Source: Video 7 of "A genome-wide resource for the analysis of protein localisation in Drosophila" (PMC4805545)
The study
The authors build a genome-wide library of Drosophila genes tagged with GFP at the C-terminus, each carried on a large genomic clone with most of its own regulatory DNA. They make fly lines from part of it and test where the tagged proteins are found in ovaries, embryos, pupae and adults.

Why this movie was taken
It tests whether a tagged protein at near-endogenous level can be filmed at high time and space resolution deep in an intact living pupa. The pupa is about 16 h after puparium formation, kept at 27 °C and viewed through a small window cut in the pupal case. It expresses βTub60D-GFP (shown in grey), a tubulin that labels myoblasts, the forming indirect flight muscle myotubes, and microtubule bundles. Single panel, one plane of a two-photon stack, one stack every 2 min for just over 3 h; clock in hh:mm. No scale bar is visible in the frames seen.

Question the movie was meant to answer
How do the myoblasts, the myotubes and their microtubules behave over this period, and can single cells be followed?

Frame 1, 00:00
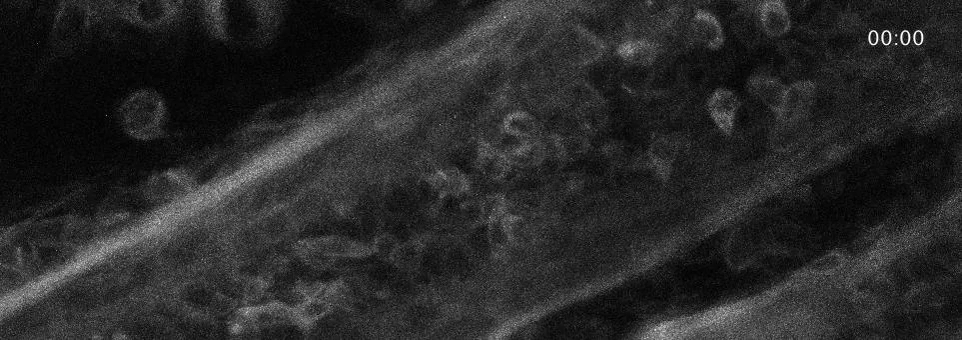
The indirect flight muscles of the fly are built in the pupal thorax by fusion: mononucleate myoblasts gather around growing myotubes, adhere and merge, adding nuclei and cytoplasm to one syncytium. From other work, the dorsal longitudinal set uses three persisting larval muscles as templates, which take in myoblasts at 12–20 h after pupal formation and split to give six fibres (PMC8834112). βTub60D is a β-tubulin isoform switched on in this lineage, so the GFP reports both cell identity and microtubules. The movie asks whether individual myoblasts can be followed, and how microtubules are arranged as the myotubes grow.

At the start, fusion partners and muscle coexist. A broad band with tubulin-rich outer margins and a hazy middle full of cells crosses the field, and a dark gap separates it from the next muscle. This is probably a template not yet split, because a wider view of the same tissue in the study's companion movie shows lens-shaped templates with the same bright margins and myoblast-filled middle. The strongest tubulin forms one long, straight band on the outer margin, probably a bundle of aligned microtubules. Rounded cells, probably myoblasts, show a tubulin rim around a dark centre, as expected if the nucleus excludes tubulin. One stands alone outside the brightest margin; others crowd over or within the middle of the band, where a single plane cannot separate attached from fused cells. No sarcomere-like striation is visible, fitting a stage before myofibrils assemble. Whether these cells are moving or fusing cannot yet be judged.

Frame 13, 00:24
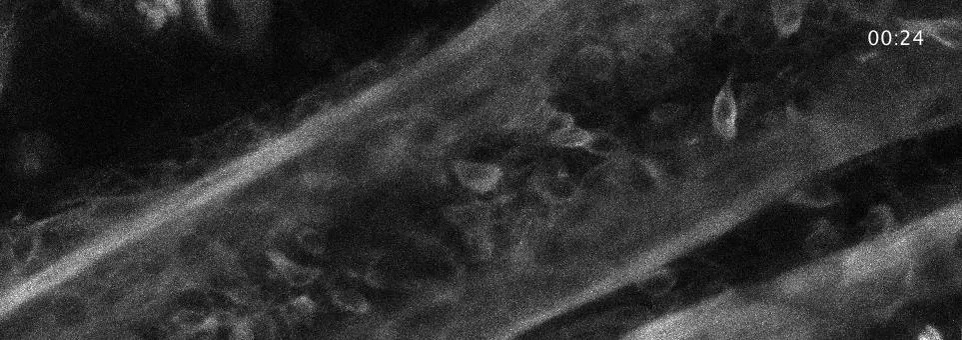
The myoblasts are actively changing shape and position while the myotubes they probably feed stay put, so single cells can be followed over minutes, at least where they are sparse. One myoblast in the dark recess between the tubulin-rich margins barely travels, but it goes from wedge to compact and nearly round at 00:12, then to a spindle with a long, thin tip by 00:20. This suggests it is probing its surroundings, with microtubules extending into the process. The lone round cell outside the myotube wanders back and forth, then fades after 00:16, probably by leaving the plane; it could be a blood cell rather than a myoblast.

In the gap between myotubes, rounded cells come into view near both margins from about 00:12, and one appears flattened along the margin by 00:24. That fits adhesion before fusion, but no merger is seen. The straight microtubule bundle persists throughout. The central zone looks more open, which could mean splitting, myoblast rearrangement or a focal shift.

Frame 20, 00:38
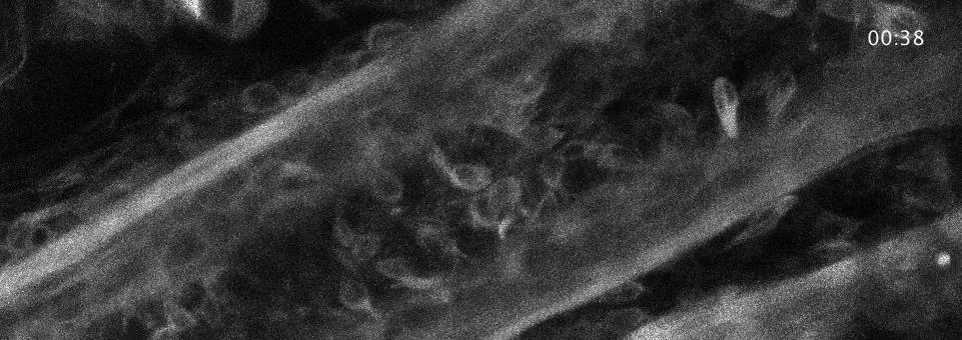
Myoblasts are now populating the middle of the band between the two tubulin-rich margins, and the band itself is broadening. The upper outer margin moves outward by most of a myoblast's width between 00:24 and 00:38 while the facing outer margin barely moves, as expected if a template swells with cells before it splits, although a tilt through the plane would look similar. The cleft has not opened further: tubulin in the middle stays at roughly two thirds of the level on either side, and where it looked open at 00:24, separate, dark-centred cells have come into view, clearly from about 00:32. They have probably crawled in, though some may have risen from another depth.

Single cells remain traceable. The spindle-shaped myoblast rounds up by 00:28, then lengthens again without travelling; a fainter neighbour joins it from 00:28 and stays. Another, in the middle of the cleft, flattens, then by 00:36 has a long, tubulin-rich process still present at 00:38, probably microtubule-supported probing for a partner. No cell visibly merges.

Along the outer margin, rounded cells and fine strands also become visible, perhaps partly through a focal shift. The large cells with bright inclusions beyond it come and go within minutes, as drifting fat body cells might; they are probably not myoblasts.

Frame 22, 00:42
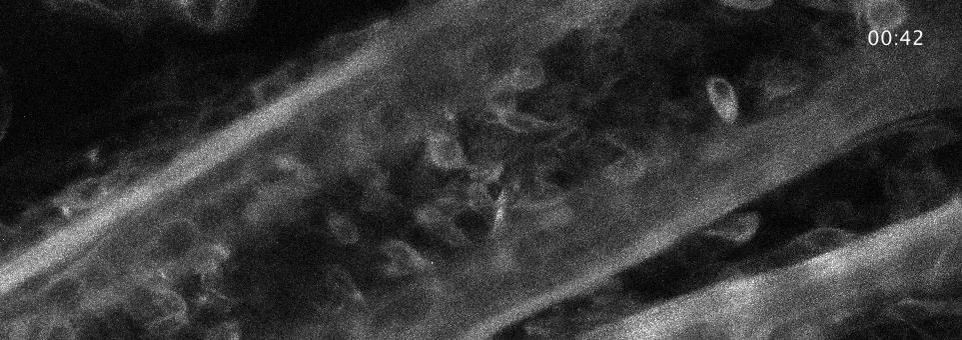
The myoblasts in the cleft are probing more than travelling. Much of what looks like movement comes from a jump of the whole scene between 00:38 and 00:40, when muscle and cells shift together by about half a myoblast's width and the plane probably changes depth. The cell that held out a long, tubulin-rich process at 00:38 gives way to a compact, bright body lying between the old body and its process once that jump is allowed for. It may have followed its leading protrusion, or the new plane may simply cut it at another level. From 00:40 to 00:42 the view is steady, and this body only becomes rounder. Nearby, a short, straight tubulin spike persists, probably a microtubule bundle in a thin process reaching toward the facing myotube.

Beyond that myotube, in the gap before the next muscle, a teardrop-shaped myoblast stays beside one margin. Another goes from lens-shaped at 00:40 to a low dome at 00:42, as expected of a cell spreading before fusion; its outline remains, so no merger is shown. The spindle-shaped myoblast shortens to an oval without leaving its place. The rounded cells along the outer margin largely fade with the jump, so they give no evidence of fusion.

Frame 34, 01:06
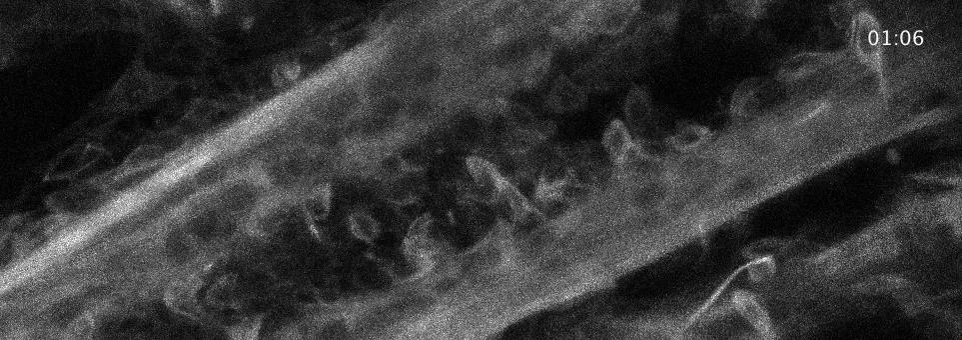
Myoblasts are making long, microtubule-rich contacts with the myotubes while the cleft between the two halves darkens: tubulin there falls gradually from about 0.65 to 0.45 of the level in the flanking muscle. No sudden step marks the change, as expected if the template is beginning to split, though slow drift in depth could contribute.

The strongest contact forms where the short spike stood. By 00:46 a myoblast stands on the central myotube by an intensely tubulin-rich foot, its top spreads into a triangle by 00:48, and the foot dims from 00:52 before a shadow crosses the site, so its fate is unknown. Close by, another cell is recognisable from about 00:58 and stretches by 01:06 into a club whose thin end reaches the same myotube. A neighbour also holds a narrow attachment there from 00:58 to 01:06 with its tubulin rim intact, so it is probably adherent but still separate.

In the gap beyond, the dome-shaped cell was only transiently attached: by 00:50 a dark strip separates it from the myotube, and a rounder partner lies against it. At 01:04 a long, thin, bright strand appears there within one interval and by 01:06 touches a rounded cell; that sudden arrival makes a separate structure as likely as a myoblast process.

Within the central myotube a short microtubule bundle persists from 00:54. Dark round areas in the opposite myotube are probably nuclei already incorporated. The spindle-shaped myoblast is lost by 00:46, its fate unknown.

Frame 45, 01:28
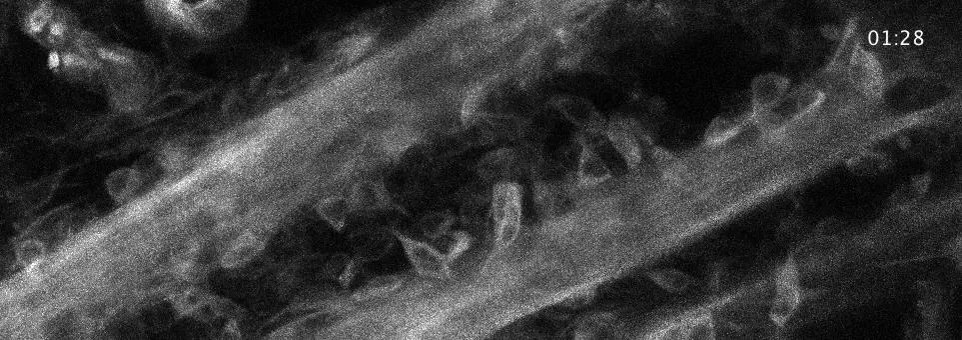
The template's two halves are separating: tubulin in the cleft drops steadily to about a quarter to a third of the flanking level by 01:28, while the central myotube grows brighter and more uniform. Most of this happens without a jump in the view, so splitting is the likely cause, although a slow depth drift could add to it. From other work, splitting of these templates depends on myoblast fusion (PMC8834112).

Myoblasts engage the new edges end-on, and one contact can be followed closely. As the club-shaped cell's old attachment changes, a tubulin-rich stalk stands on the central myotube from 01:08. The cell body shortens toward it through 01:18, and by 01:20 body and stalk are one piece; by 01:28 this is a broad, dark-centred column rooted on the myotube. Probably the myoblast anchored by a foot and drew its body in, though the myotube may have made the stalk. The rim is still intact, so adhesion rather than fusion is shown. Nearby myoblasts round up and elongate while staying near the same margin.

The long, bright strand beyond this myotube slides about three myoblast widths between 01:10 and 01:14 and is gone by 01:20, so it was a mobile object, neither a myoblast process nor a fixed tracheole.

The opposite myotube's sharp tubulin band becomes broader and dimmer, and its dark nuclei-like areas fade; a focal change could explain both as readily as microtubule rearrangement.

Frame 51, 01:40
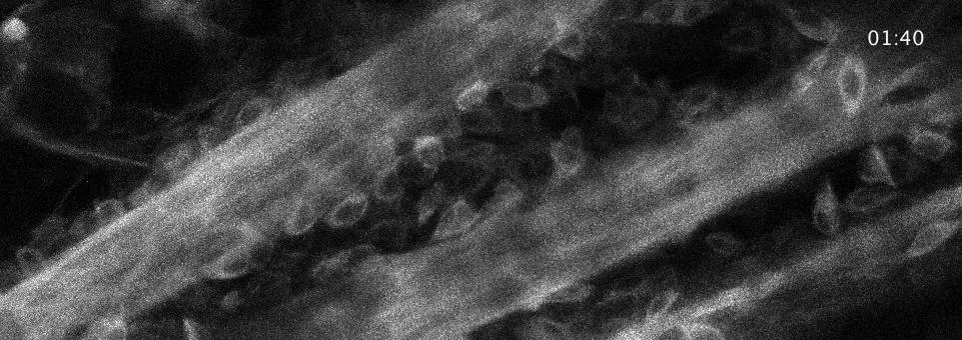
The myoblasts are shortening and flattening onto the myotubes, the closest this movie has come to a merger, though fusion is still not shown. The column-shaped cell becomes a rounded body on a narrow foot by 01:34, then a teardrop, and by 01:38 a small cone seated on the myotube. Its tubulin rim stays bright, so it has probably drawn itself down onto its anchor; sliding partly out of the plane would look similar. Beside it, the V-shaped cell persists until 01:34, and by 01:38 a thin lens lies along the margin there, perhaps the same cell spreading.

Toward the far end of this myotube, another cell keeps a sharp tubulin ring from 01:30 to 01:40, which suggests that it is still unfused despite lying against or over the myotube.

Rounded cells gradually line the opposite myotube's outer margin. The abrupt change across the whole scene at 01:40 is probably a depth shift rather than mass migration, and it hides the cone's fate. Tubulin streaks still run lengthwise within the myotubes.

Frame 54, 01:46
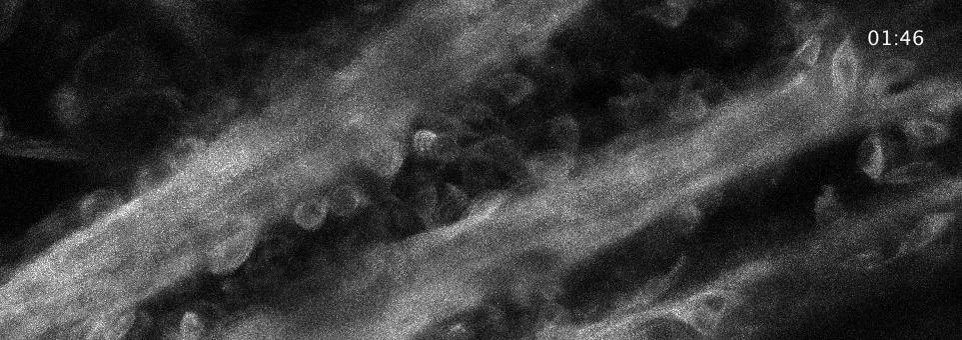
Myoblasts keep reshaping at the myotube surfaces, and one now gives the best candidate for a merger. On the margin of the central myotube facing the cleft, a low dome with its own tubulin rim appears at 01:42. By 01:44 its inner boundary is no longer visible and the bulge looks continuous with the myotube; only a faint bump is left at 01:46. This sequence would fit a fusion pore opening and the cytoplasms mixing, but the myotube edges also shift in and out of focus, so the cell may simply have left the plane.

Across the cleft, a short tubulin spike lengthens by 01:44 into a curved process that still reaches away from its myotube at 01:46, probably a myoblast protrusion. Its neighbours change differently: a triangular cell rounds up, and a spindle-shaped one shortens. The ringed cell at the far end becomes a spindle but keeps its rim and dark centre, so sixteen minutes of contact or overlap have not led to visible fusion.

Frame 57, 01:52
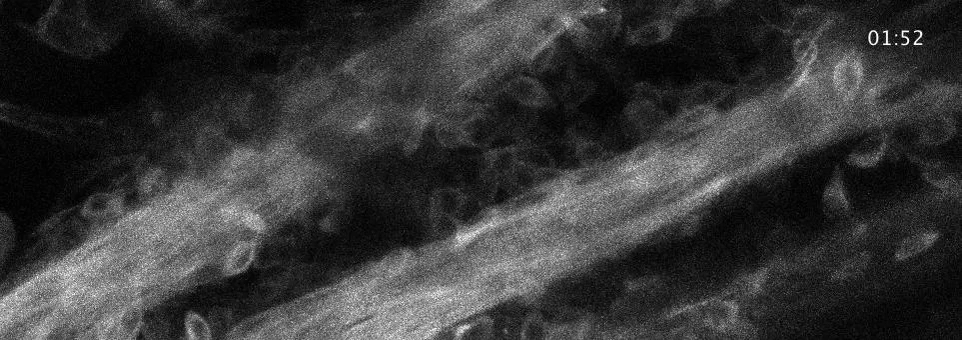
The myoblasts are lingering at the myotube surfaces as separate cells, which weakens the best merger candidate. Where the dome seemed to dissolve into the central myotube, a small rimmed cell sits at 01:48, then a pointed bump, and by 01:52 the margin is smooth. The lost boundary at 01:44 therefore probably did not mark fusion, and the later loss is no better evidence.

A bulge on the upper myotube that looked continuous at 01:46 teaches the same lesson: it resolves into a lens, then a dark-centred ring by 01:52, so an attached myoblast can look merged in one plane. Its rounded neighbour points toward the myotube at 01:48 and then vanishes as that stretch of myotube dims, suggesting a focal shift.

In the cleft, one myoblast extends a sharp tip by 01:50, then broadens into a cone, while the curved process shortens and disappears. The ringed cell at the far end rounds up again, still unfused after 22 minutes. Lengthwise tubulin streaks sharpen in the central myotube, showing parallel microtubules, though better focus may explain the change.

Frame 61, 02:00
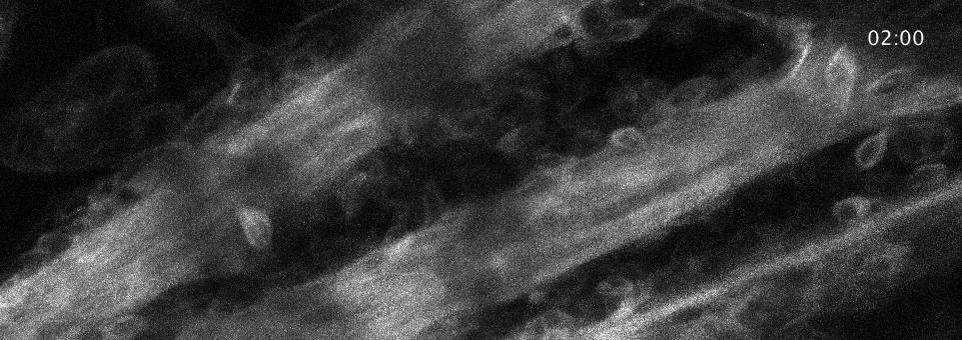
The myoblasts are still remodelling at the myotube surface without visibly fusing. On the upper myotube, a compact tubulin-rich body beside the fading ringed cell becomes a wedge by 01:56, then by 01:58 a rimmed teardrop that stays put through 02:00. It is probably one attached cell rounding and stretching out from its contact, its microtubules following the new shape; the ringed cell may have left the plane or been replaced by this neighbour. The cell at the far end of the central myotube compacts by 01:58, then draws out a pointed tail, still rimmed after 30 minutes. In the cleft, the cup-shaped myoblast becomes oval, then a teardrop, while the cone-shaped one rounds up and is lost to view.

A straight tubulin band sharpens along the lower myotube from 01:56. If it is the earlier band, its dimming was probably focal, not microtubule disassembly. Dim patches across the other myotubes probably reflect depth or shadowing, since lengthwise streaks persist on either side.

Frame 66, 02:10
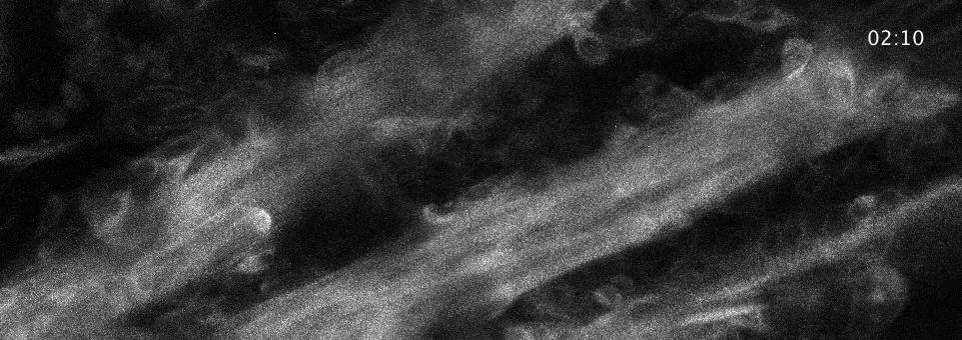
The myotubes keep their lengthwise microtubule arrays while the myoblasts around them turn over quickly in the plane. The teardrop on the upper myotube loses its clear rim by 02:02, becomes angular and tailed at 02:04, and fades by 02:06. A blunt bulge there at 02:08, apparently continuous with the myotube, resolves into a bright, rounded, tubulin-rich cap by 02:10. Fusion would be tempting to infer, but the cap may be the same cell, a neighbour or a myotube projection. Pointed projections also emerge along this myotube's outer margin as its surroundings change, so a depth shift probably contributes.

At the far end of the central myotube, the rimmed cell rounds up and elongates again, apparently unfused after 40 minutes; beside it, a curved tubulin-rich edge gives way to a rounded cell. Between the myotubes, one cell looks two-lobed at 02:06 but is a single ring at 02:08, so division is not shown.

Tubulin streaks now cross the central myotube's former dim patch, supporting depth or shadowing over local microtubule loss.

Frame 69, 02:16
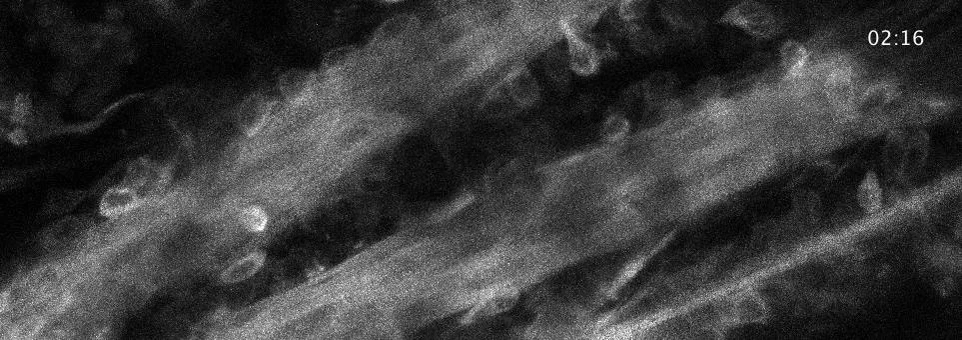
Myoblasts are holding onto the myotubes by different kinds of contact, some steady and some changing within minutes, and again none visibly fuses. The tubulin-rich cap on the upper myotube stays put throughout. It looks hooked and continuous with a lengthwise streak at 02:12, then becomes a compact, rounded body by 02:14, which favours an attached myoblast over a myotube projection. The cell beside it resolves into an oval with a complete tubulin rim.

Farther along, a myoblast hangs from this myotube by a thin, tubulin-rich stalk from 02:12 to 02:16, probably a microtubule-supported tether. On the outer margin, a round, rimmed cell at 02:12 becomes narrow by 02:14 and a thin sliver along the myotube at 02:16. It may be spreading before fusion, but sliding out of the plane would look the same.

By the lower myotube, a round cell becomes a pointed spindle by 02:16. At the central myotube's far end, the cell followed since 01:30 keeps a readable rim to 02:14, about 44 minutes, then blurs into the hazy myotube end, so its fate is open. The rounded neighbour beside it is a different cell and keeps a flat, tubulin-rich face against the myotube.

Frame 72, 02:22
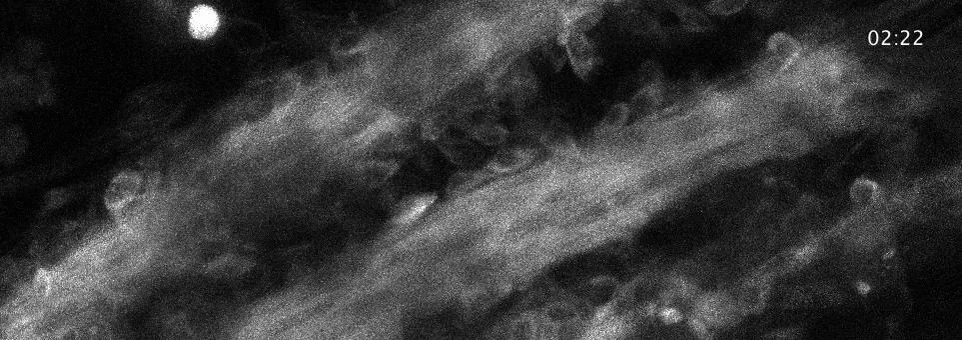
The myoblasts keep cycling between flattened and rounded forms at the myotube surface, so flattening alone is a poor sign of fusion. On the upper myotube's outer margin, a ringed cell narrows by 02:18, blurs, and a round, rimmed cell is there again at 02:22. The spindle beside the lower myotube rounds up too. The stalked myoblast keeps its tether while its body rounds, lengthens and shortens, so attachment can outlast several shape changes.

The tubulin-rich cap shrinks at 02:18 and is gone by 02:20. It may have fused or left the plane; the lower myotube's band also fades, favouring a depth change there. In the cleft, myoblasts collect along the central myotube, and by 02:22 a dark line still separates one rimmed lens from it. Lengthwise microtubule streaks now run through this myotube's former dim patches.

A solid, very bright body passes outside the muscle at a fairly steady pace, probably a blood cell or drifting fat body material, not a myoblast.

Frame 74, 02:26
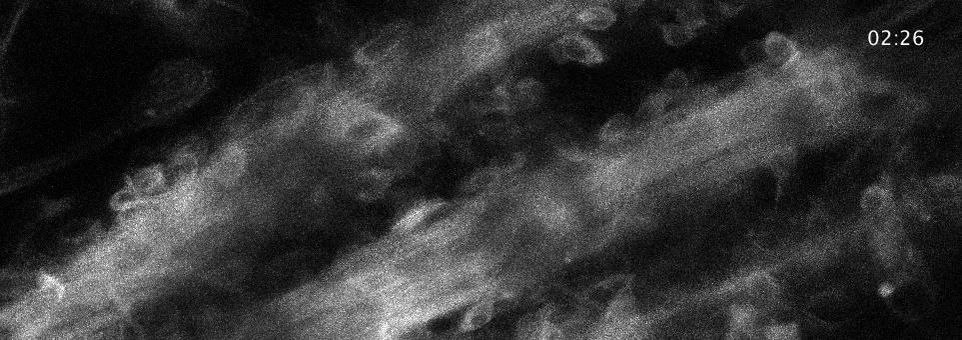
The myoblasts are sitting in loose rows along the myotubes and still keeping their own outlines. On the upper myotube's outer margin, the single ringed cell of 02:22 has company by 02:24, and several rimmed cells lie side by side there through 02:26. Two minutes is short for mass recruitment, so most probably came into the plane.

At the stalked myoblast's place, two round cells are stacked by 02:24, and by 02:26 they are a lens and a pointed spindle with a gap between them. The tether may have been partly a contact with this neighbour; division is possible but not shown.

In the cleft, the tubulin-rich lens on the central myotube dims, then brightens, with a dark line still separating part of it from the myotube. The myotube beside it dims too and regains lengthwise streaks, favouring shadowing or depth over microtubule loss. A thin spike now projects from this myotube's opposite margin. The rounded cell at its far end, the neighbour that came into view by 02:10, rounds up again with its rim intact, so it has kept its place for at least 16 minutes without visible fusion.

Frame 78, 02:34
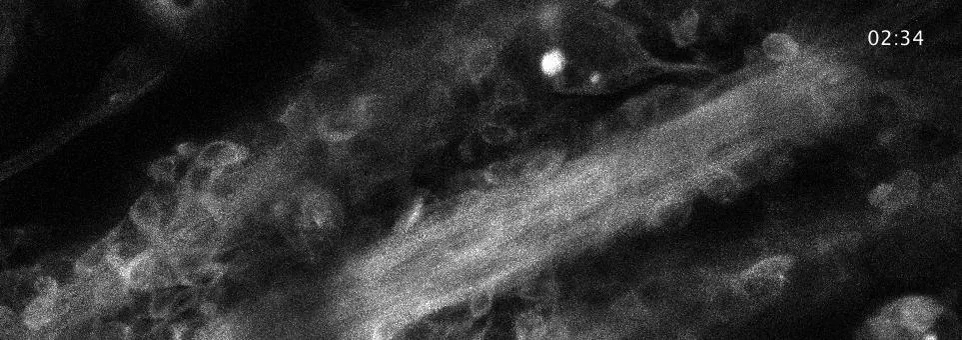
The central myotube now shows its microtubule array most clearly: from 02:30 parallel tubulin streaks run along nearly its whole visible length. Its dim patch shifts at 02:28 and is gone two minutes later, too coherently for local microtubule loss and regrowth, so something drifting above probably shadowed it. Low domes and rimmed cells line both margins, consistent with myoblasts attached along the myotube, none visibly merging.

The tubulin-rich lens in the cleft gives the clearest single-cell behaviour. It lies about 15° from the line of the myotube at 02:26, tilts to about 40° by 02:30, holds that angle, and is a thin rod by 02:34. The myoblast is probably pivoting on a narrow contact, so lying flat was reversible rather than a committed step to fusion.

The upper myotube loses its streaks as a cluster of rimmed cells replaces them by 02:34, most likely because the plane now cuts through its myoblast covering. The rounded cell at the central myotube's far end keeps a complete rim. A large cell with bright inclusions and a tapered extension enters the gap, probably fat body or a blood cell.

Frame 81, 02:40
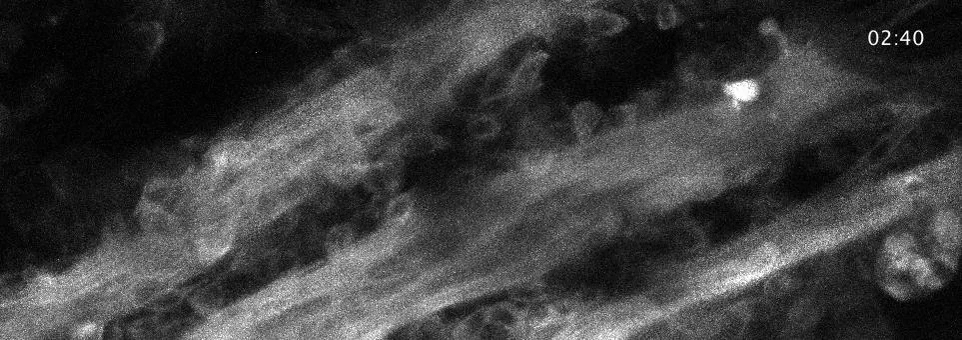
The myoblasts remain attached to the myotubes by narrow contacts, and the cleft cell now shows how flexible one is. Its tilted, tubulin-rich rod lengthens and bends along the central myotube by 02:36. At 02:38 a thin hook reaches from about the same place into the cleft, probably the same myoblast swinging out a microtubule-supported process, though a neighbour could have replaced it.

Below the upper myotube, a rimmed, box-shaped cell draws out a tail by 02:38. The rounded cell at the central myotube's far end stays round until 02:36, then becomes a small rimmed triangle at 02:38, still unfused some 28 minutes after it was first seen as a ring. The knob on a stalk near there at 02:40 appears only with a jump of the whole scene, so it cannot be taken as the same cell.

At 02:40 lengthwise streaks return to the upper myotube and the lower one's tubulin band reappears sharply. That jump is probably a depth shift, and it supports intact arrays beneath the myoblast covering.

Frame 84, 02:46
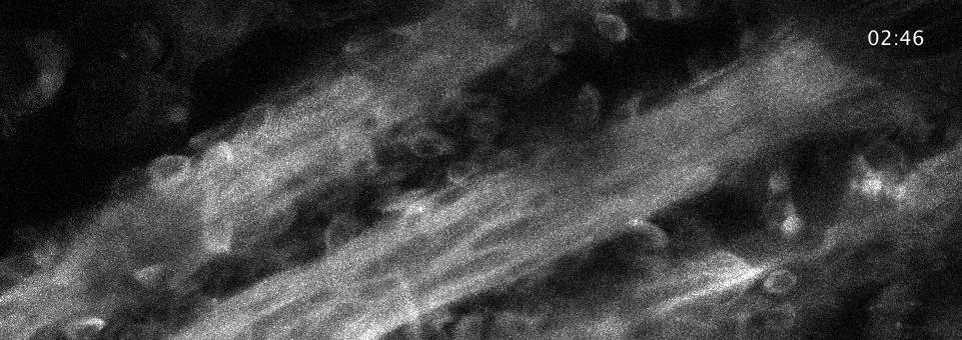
The central myotube's microtubules now resolve into separate lengthwise bundles. By 02:44, and more clearly at 02:46, bright tubulin strands flank narrow, tapered dark slits. These slits probably hold nuclei or other tubulin-poor cytoplasm; early clefts of myotube splitting are possible, but they appear as the dim patch clears and the scene refocuses, so new splitting is not shown.

Attached myoblasts keep reshaping in place. On this myotube's upper margin, one goes from a wedge to an upright, rimmed oval at 02:42, then to a spindle, and by 02:46 is broader and less distinct. Nearby, a small ring gives way to a pointed projection at 02:42, then a low patch along the margin, perhaps the same cell flattening. A hooked, tubulin-rich rim emerges on the opposite margin by 02:46.

Across the upper myotube, a long cell outline becomes clear at 02:46, probably a myoblast lying over it. The far-end knob is gone by 02:42, its fate unknown; fusion is not shown.

